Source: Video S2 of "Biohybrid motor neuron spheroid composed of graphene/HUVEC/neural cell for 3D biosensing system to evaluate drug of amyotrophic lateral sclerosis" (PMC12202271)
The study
The authors make motor neuron (MN) spheroids from human neural stem cells mixed with reduced graphene oxide particles and human endothelial cells (HUVECs), called biohybrid MN spheroids. They place about ten on a bundle of C2C12 mouse muscle cells in hydrogel, as a 3D neuromuscular junction (NMJ) model.

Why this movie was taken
It belongs to the chemical stimulation test. Glutamate, an excitatory neurotransmitter, is added to the co-culture medium because the authors use it to act on the motor neurons rather than on the muscle fibres. Imaging is by optical microscope, with no fluorescent marker. The clips follow one another, with on-screen labels: the first usable frame reads "NMJ with biohybrid MN spheroid, No Glutamic acid", the last "100 µM Glutamic acid". The field of view differs between them. Clips with control spheroids may also be included; this is not certain. No clock or scale bar is seen in these frames.

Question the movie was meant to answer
Does the muscle bundle move, and does its movement differ between the conditions without and with glutamate?

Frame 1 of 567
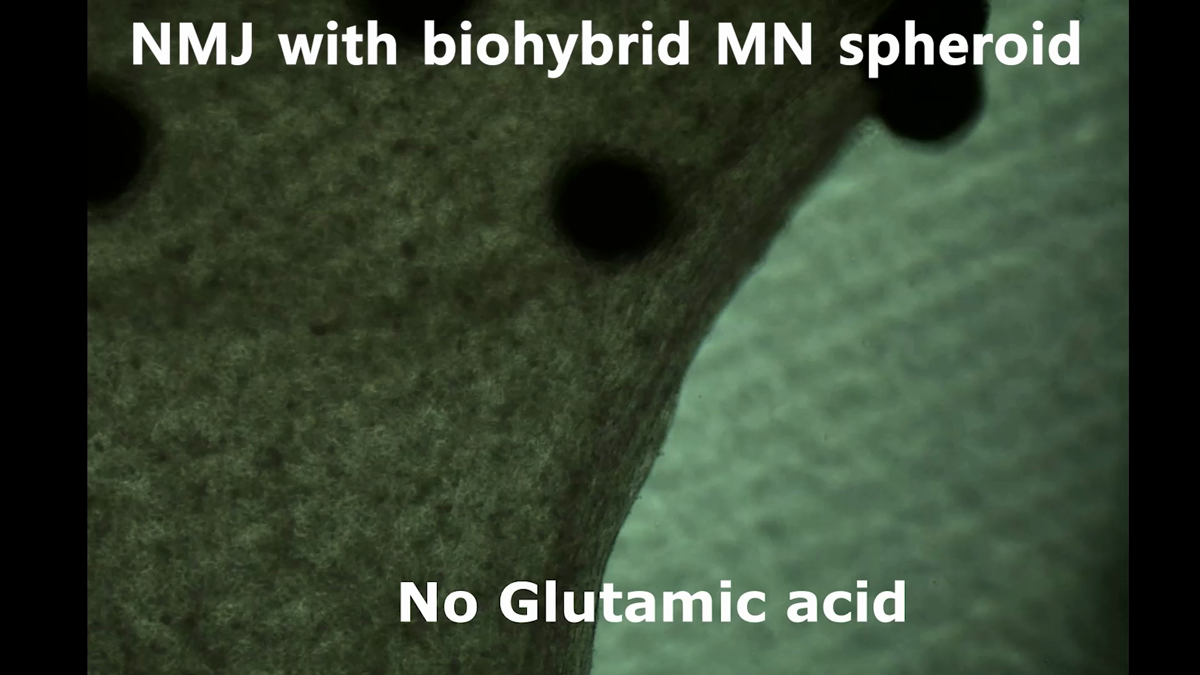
The system is an engineered neuromuscular tissue: a dense bundle of C2C12 muscle cells in hydrogel carrying several round, opaque bodies, which are the biohybrid motor neuron spheroids. Their density and light-absorbing graphene probably make them so dark. One sits on the muscle near its free margin, and others lie further in or overhang the edge. The muscle cells look grainy and unordered inside the bundle, but along the curved margin they form fine streaks parallel to the edge, as expected where cells pull on the gel and align along the line of tension.

In a working junction, motor neurons extend axons to the myotubes and release acetylcholine, whose receptors depolarise the muscle membrane; calcium released inside the fibre then drives actin-myosin shortening. Glutamate should act upstream, opening receptors on the motor neurons, so any added contraction would suggest that neurons are driving the muscle. Neither axons nor synapses can be resolved here.

The tissue is now in its baseline state, without added glutamate. The bundle is intact and its margin smooth, but one frame cannot show whether it is resting or twitching. Some movement could occur even now, since cultured myotubes and motor neurons can be spontaneously active.

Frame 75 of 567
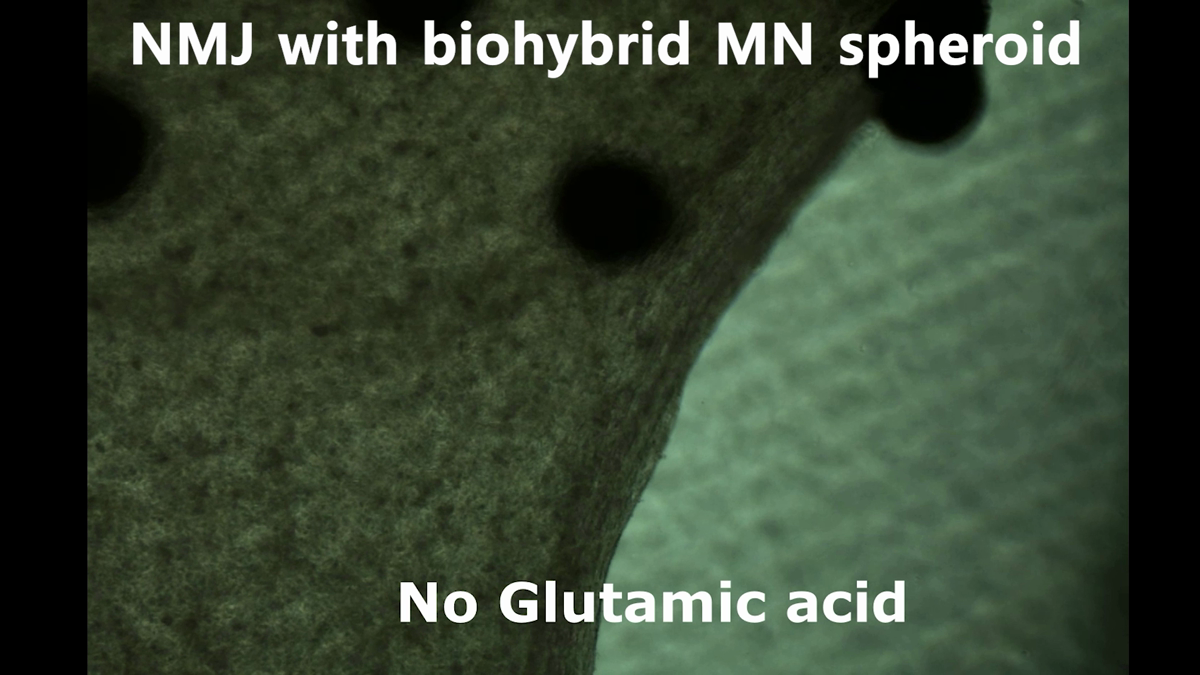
The muscle bundle twitches four times here without added glutamate, and it keeps a rhythm: pulls start at frames 6, 22, 38 and 54, about 16 frames apart. Each carries the spheroid near the edge 0.08 to 0.14 of its diameter toward the free margin and along it, and the gel then recoils fully. A fifth, very weak pull of about 0.02 falls close to the next beat and is what displaces the tissue slightly now.

Brief, reversible movement fits calcium-triggered shortening and elastic recoil. The pattern behind the clear area beside the bundle stays still while the tissue moves, so a moving stage or dish does not explain it. Some pulls seem held for several frames only because the picture is repeated, so their duration cannot be read.

A regular beat implies a pacemaker, either motor neurons firing spontaneously or myotubes with their own membrane or calcium oscillation. Periodic spontaneous twitching is also known from other muscle tissue co-cultured with motor neurons (PMC6444989). A glutamate effect must therefore appear as a faster or stronger beat.

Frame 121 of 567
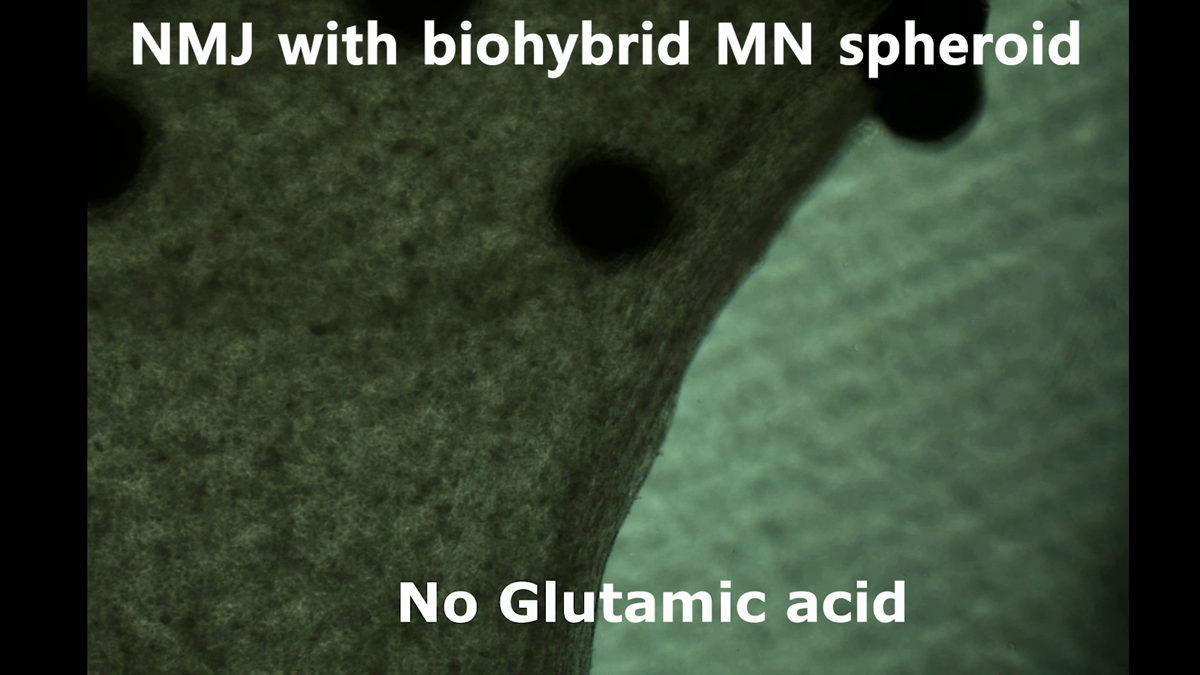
The muscle bundle keeps its rhythm without glutamate, but the pulls are weaker at first. The spheroid near the edge moves by only 0.04 of its diameter at frame 90 and by 0.10 at frame 106, toward the free margin and along it, and the tissue rests between and after these pulls. The interval is again about 16 frames, so the present resting moment falls just before the next beat is due.

The direction is the same as before, which favours the same fibres contracting each time, with the gel recoiling elastically. The beat keeps its timing while the strength varies. The trigger may therefore be regular while the number of recruited fibres changes, although a brief twitch caught partway by the slowly refreshed picture would also look weak.

Nothing here shows whether the motor neurons or the myotubes themselves set the pace.

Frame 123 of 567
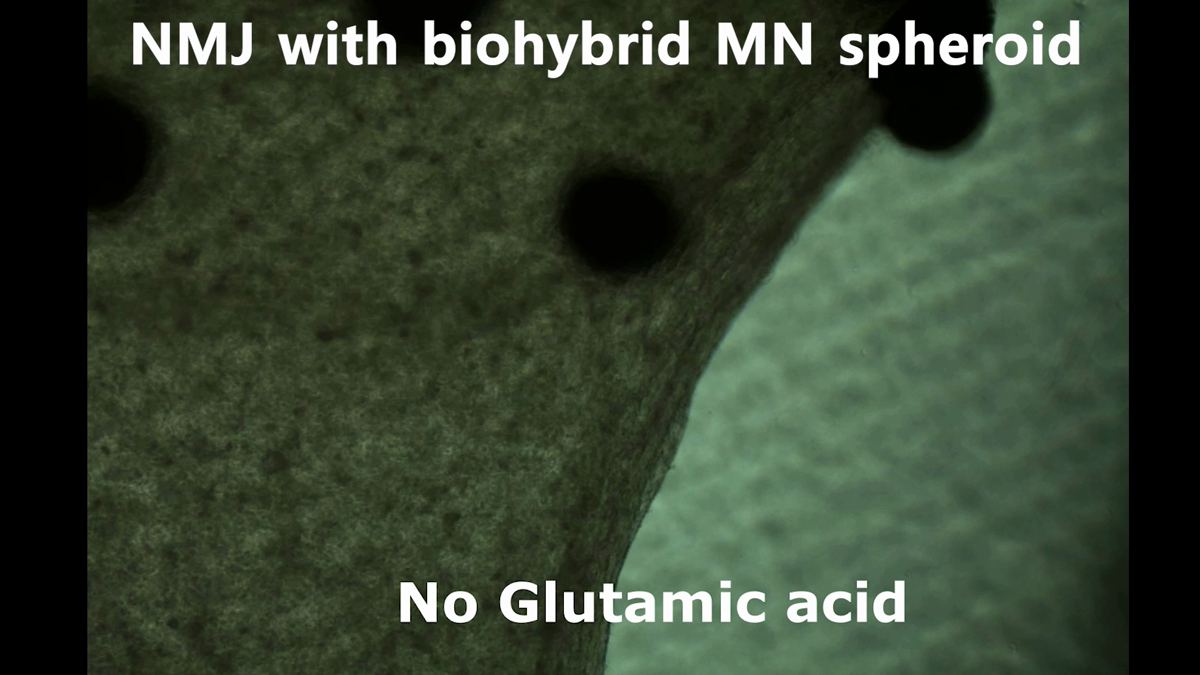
The muscle bundle begins its next beat without added glutamate, about 16 frames after the last, and here the onset itself is caught. Between one frame and the next, the spheroid near the edge jumps by 0.14 of its diameter toward the free margin and along it, one of the largest pulls so far. The picture is then repeated, so the apparent hold says nothing about how long the fibres keep their tension.

So fast an onset fits many fibres shortening together after calcium release. The whole visible bundle moves the same way, but unequally: the muscle far from the margin travels only about half as far as the muscle beside the edge spheroid. The pattern behind the clear area does not move. The bundle is therefore being deformed, which a moving stage or dish could not do. The pull may come from fibres near the margin or from others outside the field, and whether motor neurons or myotubes trigger it remains unresolved.

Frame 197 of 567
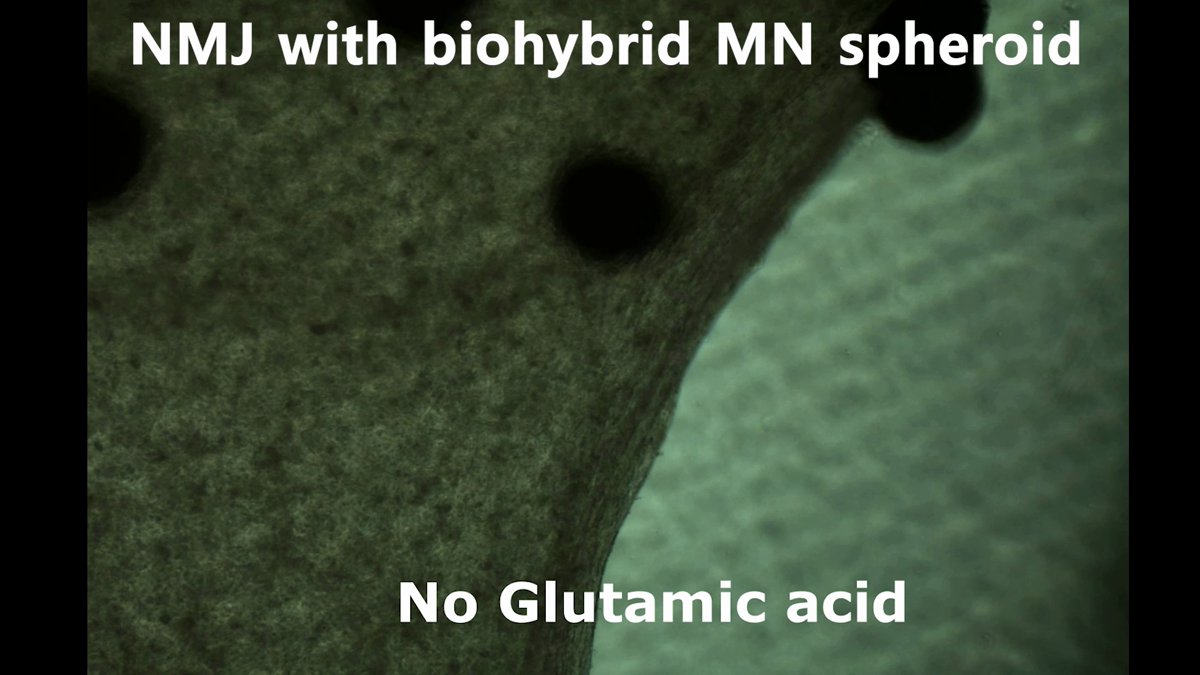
The muscle bundle relaxes from this pull within a few frames and then beats four more times without glutamate, at frames 138, 154, 171 and 190, so the interval stays at 16 to 19 frames. The strength varies widely: the spheroid near the edge moves 0.08, 0.15, 0.05 and 0.06 of its diameter, always toward and along the free margin. The pull at frame 154 is the largest yet. At frame 171 the muscle texture is smeared, so the tissue was caught moving and the true peak was probably higher.

The tissue rests again now at its original place, so there is no lasting shortening. Calcium is probably pumped back into internal stores between beats, releasing cross-bridges so the stretched gel recoils.

The steady timing suggests one pacemaker driving the visible fibres together. Its identity, motor neuron or myotube, is still unknown.

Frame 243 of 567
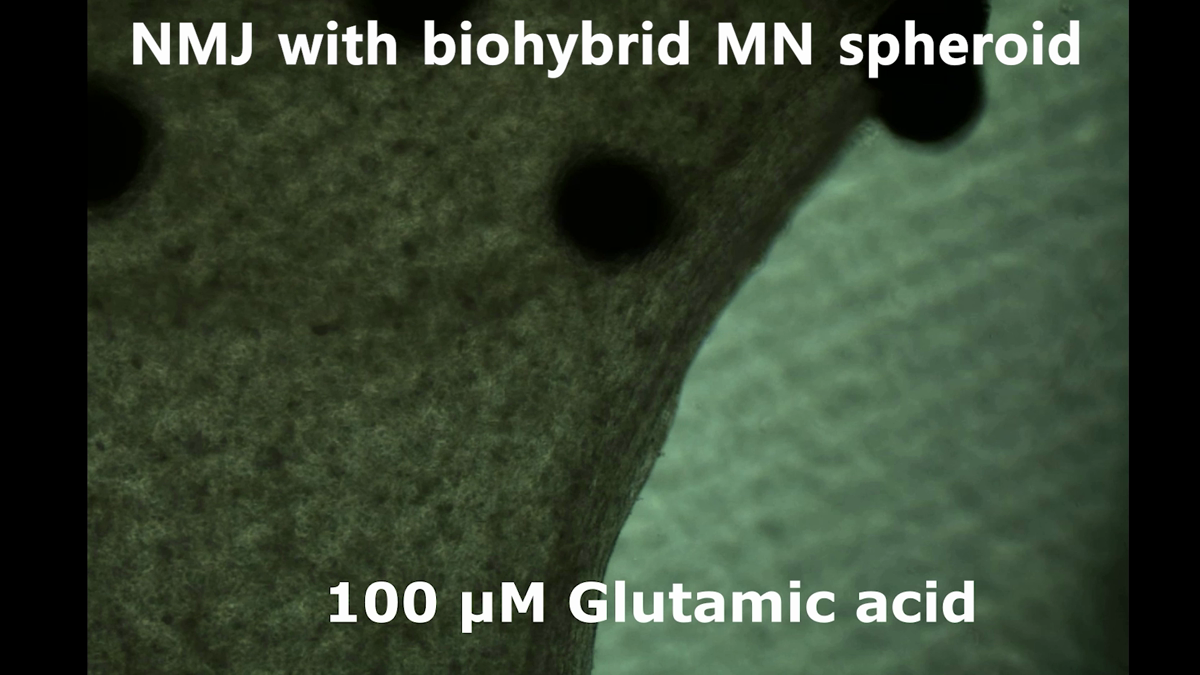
The muscle bundle keeps beating to the end of this stretch, with pulls at frames 206, 222 and 240 that carry the spheroid near the edge 0.12, 0.12 and 0.06 of its diameter toward and along the free margin. They fall 16 to 18 frames apart, as before, and the tissue has just recoiled from the last one.

The label changes to 100 µM glutamate during frames 239 to 241, but the spheroids, the margin and the background do not move, and the pull at frame 240 arrives on the existing beat. This is probably still the untreated recording with the new title laid over it, so it cannot show a first response to glutamate. The addition itself is not seen.

Once glutamate reaches the spheroids it should depolarise motor neurons, and their acetylcholine should recruit myotubes. In another muscle and motor neuron co-culture, twitch frequency rose with glutamate dose and curare stopped the twitching (PMC6444989). A change in beat interval is therefore the thing to look for.

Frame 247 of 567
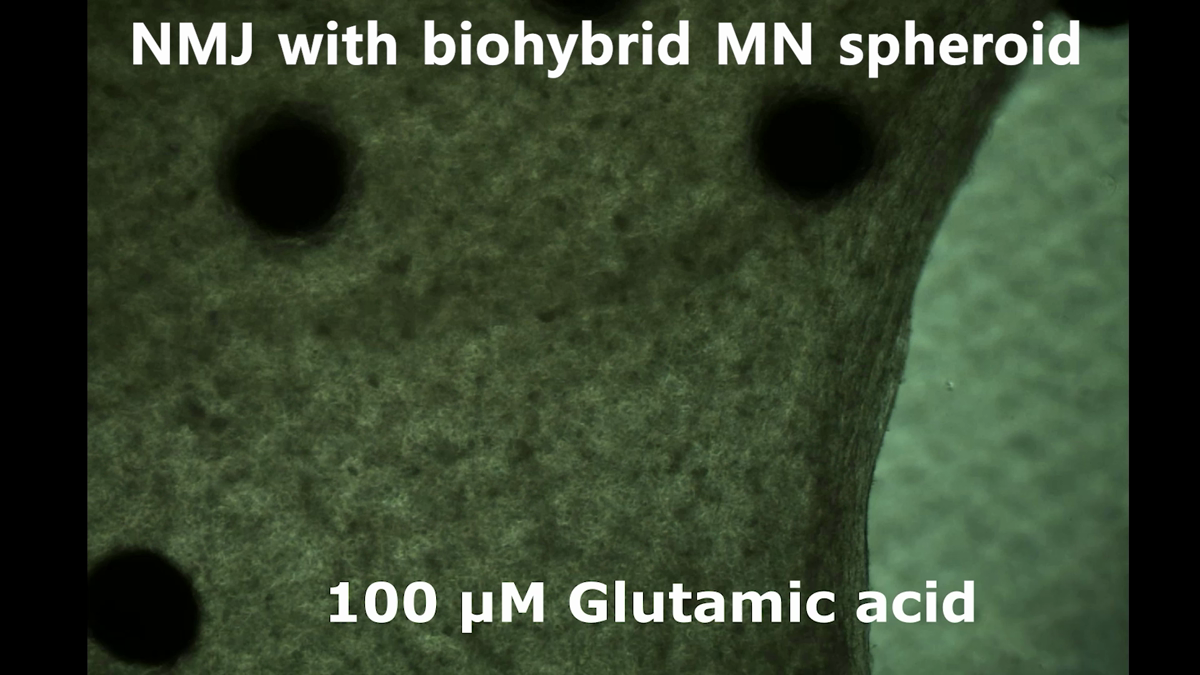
The neuromuscular tissue has not contracted here. The recording changes to a new view in a single step, in which the spheroid near the edge appears about two diameters away and the whole arrangement is turned by roughly ten degrees. No twitch would rotate the bundle like this. The muscle texture matches closely once the turn is allowed for, and the margin keeps its curve and aligned streaks, so this is the same tissue, repositioned in the dish, perhaps when glutamate was added. It therefore serves as its own control.

The treated recording probably begins now, since the field had stayed the same until this step.

The preserved texture suggests no large lasting shortening of the bundle. Whether glutamate-excited motor neurons drive the muscle harder or faster must be judged from movements relative to this new resting position.

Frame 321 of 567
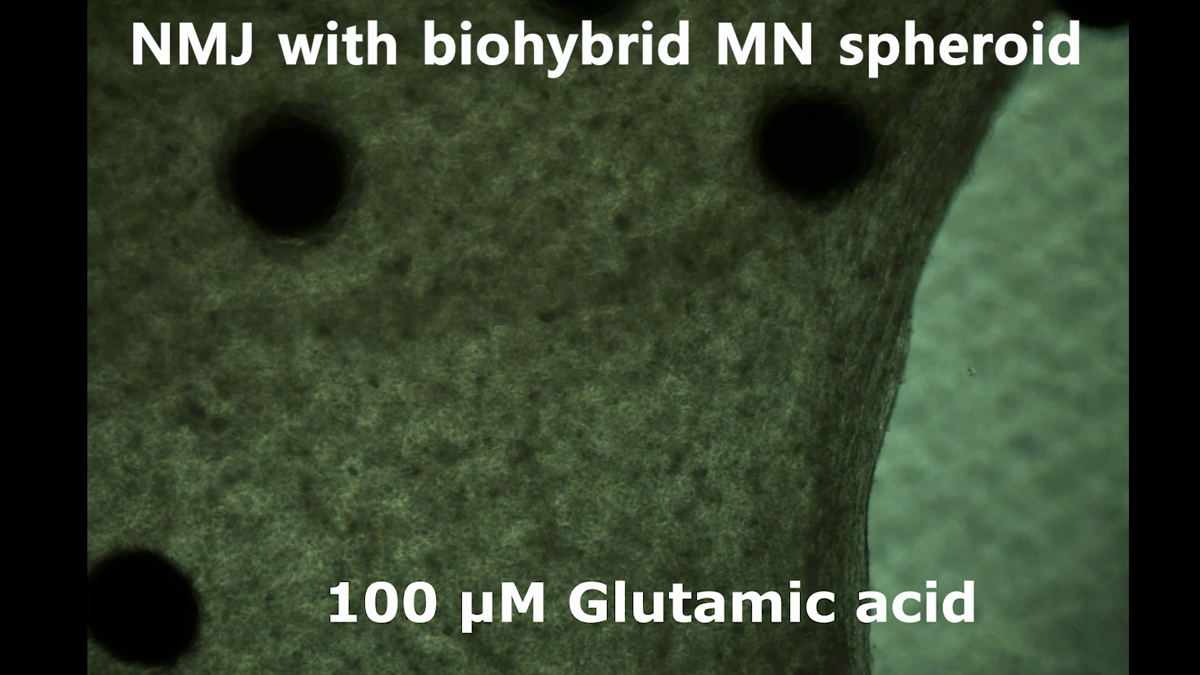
The muscle bundle beats faster and harder in the treated recording. Strong pulls come at frames 250, 261 and 272, about 11 frames apart instead of 16, and each carries the spheroid near the edge 0.16 to 0.18 of its diameter toward and along the free margin, more than any pull without glutamate. Further pulls follow at frame 292 (0.11), frame 303 (0.16) and, weakly, frame 315 (0.04), with almost nothing near frame 282 where one would be due. The tissue is at rest now.

The deeper spheroid moves a little under half as far as the one near the edge, while the pattern behind the clear area stays still, so the bundle is again stretched rather than carried.

A shorter interval with stronger pulls is what glutamate-excited motor neurons would produce, by firing more often and releasing enough acetylcholine to recruit more myotubes. Repositioning and handling of the tissue, or a different playback speed, could also shorten the interval; playback alone would not enlarge the pulls.

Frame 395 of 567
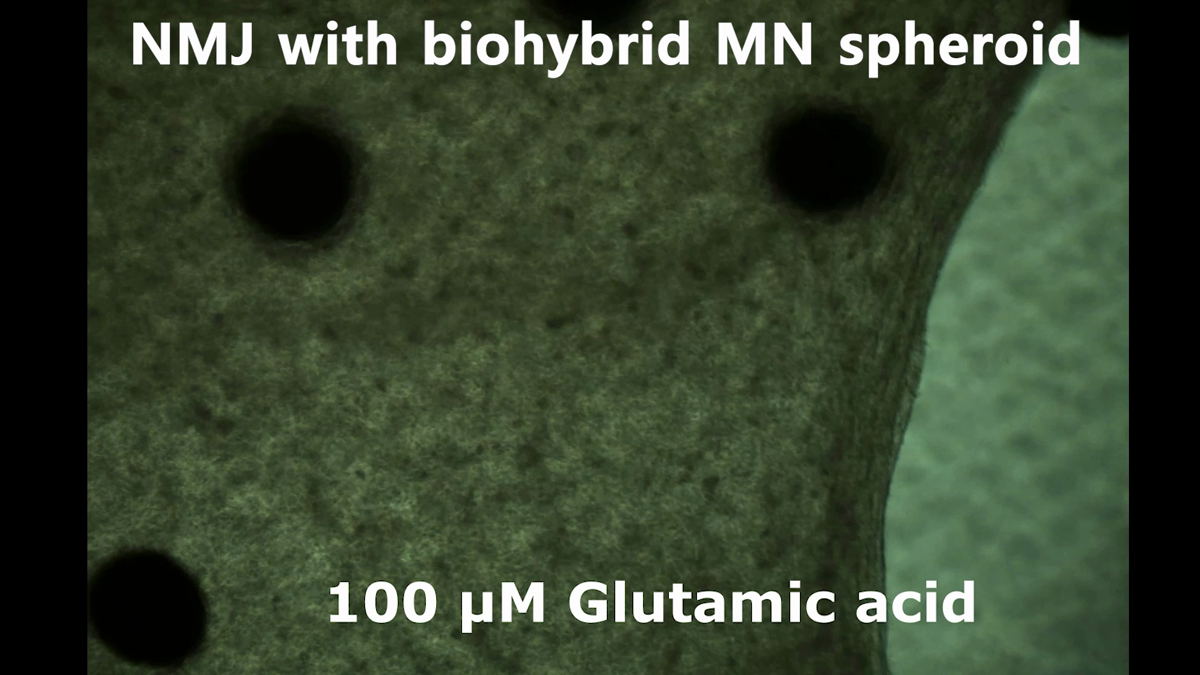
The muscle bundle continues its faster beat with glutamate, first weakly and then strongly. The spheroid near the edge moves 0.09 of its diameter at frame 333, 0.06 at frame 345 and barely 0.02 near frame 357. It then moves 0.13 at frame 364, 0.08 at frame 375, 0.17 at frame 382 and 0.15 at frame 394, where it is still displaced now. Most intervals are 11 to 12 frames, with some as short as 7.

The direction is unchanged and the deeper spheroid again moves less than half as far, so the same part of the bundle is being stretched each time. Waxing and waning at a nearly steady pace suggests that the number of fibres answering each beat changes, as would happen if motor neuron bursts reach the myotubes with varying success. Some weak pulls may only be strong ones caught partway.

More frequent pulls fit extra drive from the motor neurons. Handling the dish or changing the medium could also excite the myotubes directly, and no blocker is applied to tell these apart.

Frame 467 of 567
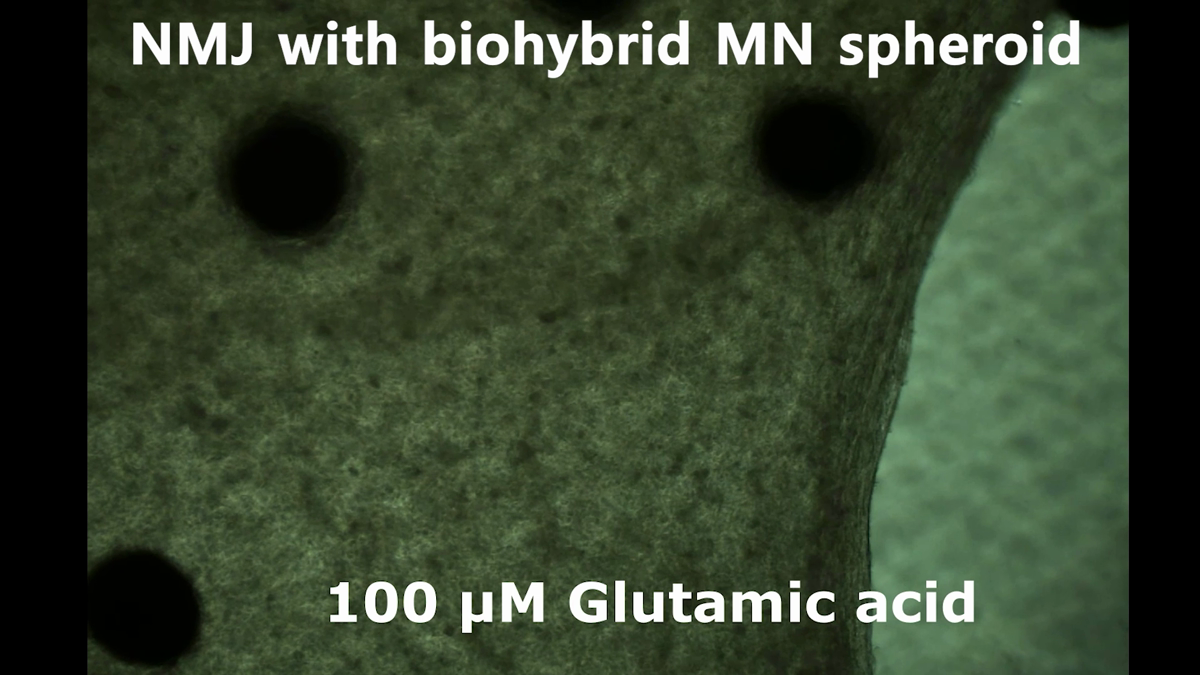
The muscle bundle relaxes from its pull and beats seven more times with glutamate present, at frames 405, 412, 424, 433, 443, 455 and 464. This is its most regular run, with intervals of 7 to 12 frames, close to 10 on average. The spheroid near the edge moves 0.09 to 0.17 of its diameter toward and along the free margin, and four of these pulls exceed anything seen without glutamate. Between pulls the tissue recoils to the same resting place, where it is now, so it is not in sustained contracture.

Complete recoil each time means the fibres clear their calcium before the next beat, so these are separate twitches and not a fused contraction. The apparent holds in some pulls are repeated pictures.

The beat is now about one and a half times as frequent per frame as before. Stronger motor neuron drive would explain both the pace and the force, as in a human co-culture where glutamate made fibres near the motor neurons contract together, and blocking transmission stopped it (PMC6516829). A faster myotube pacemaker could look similar.

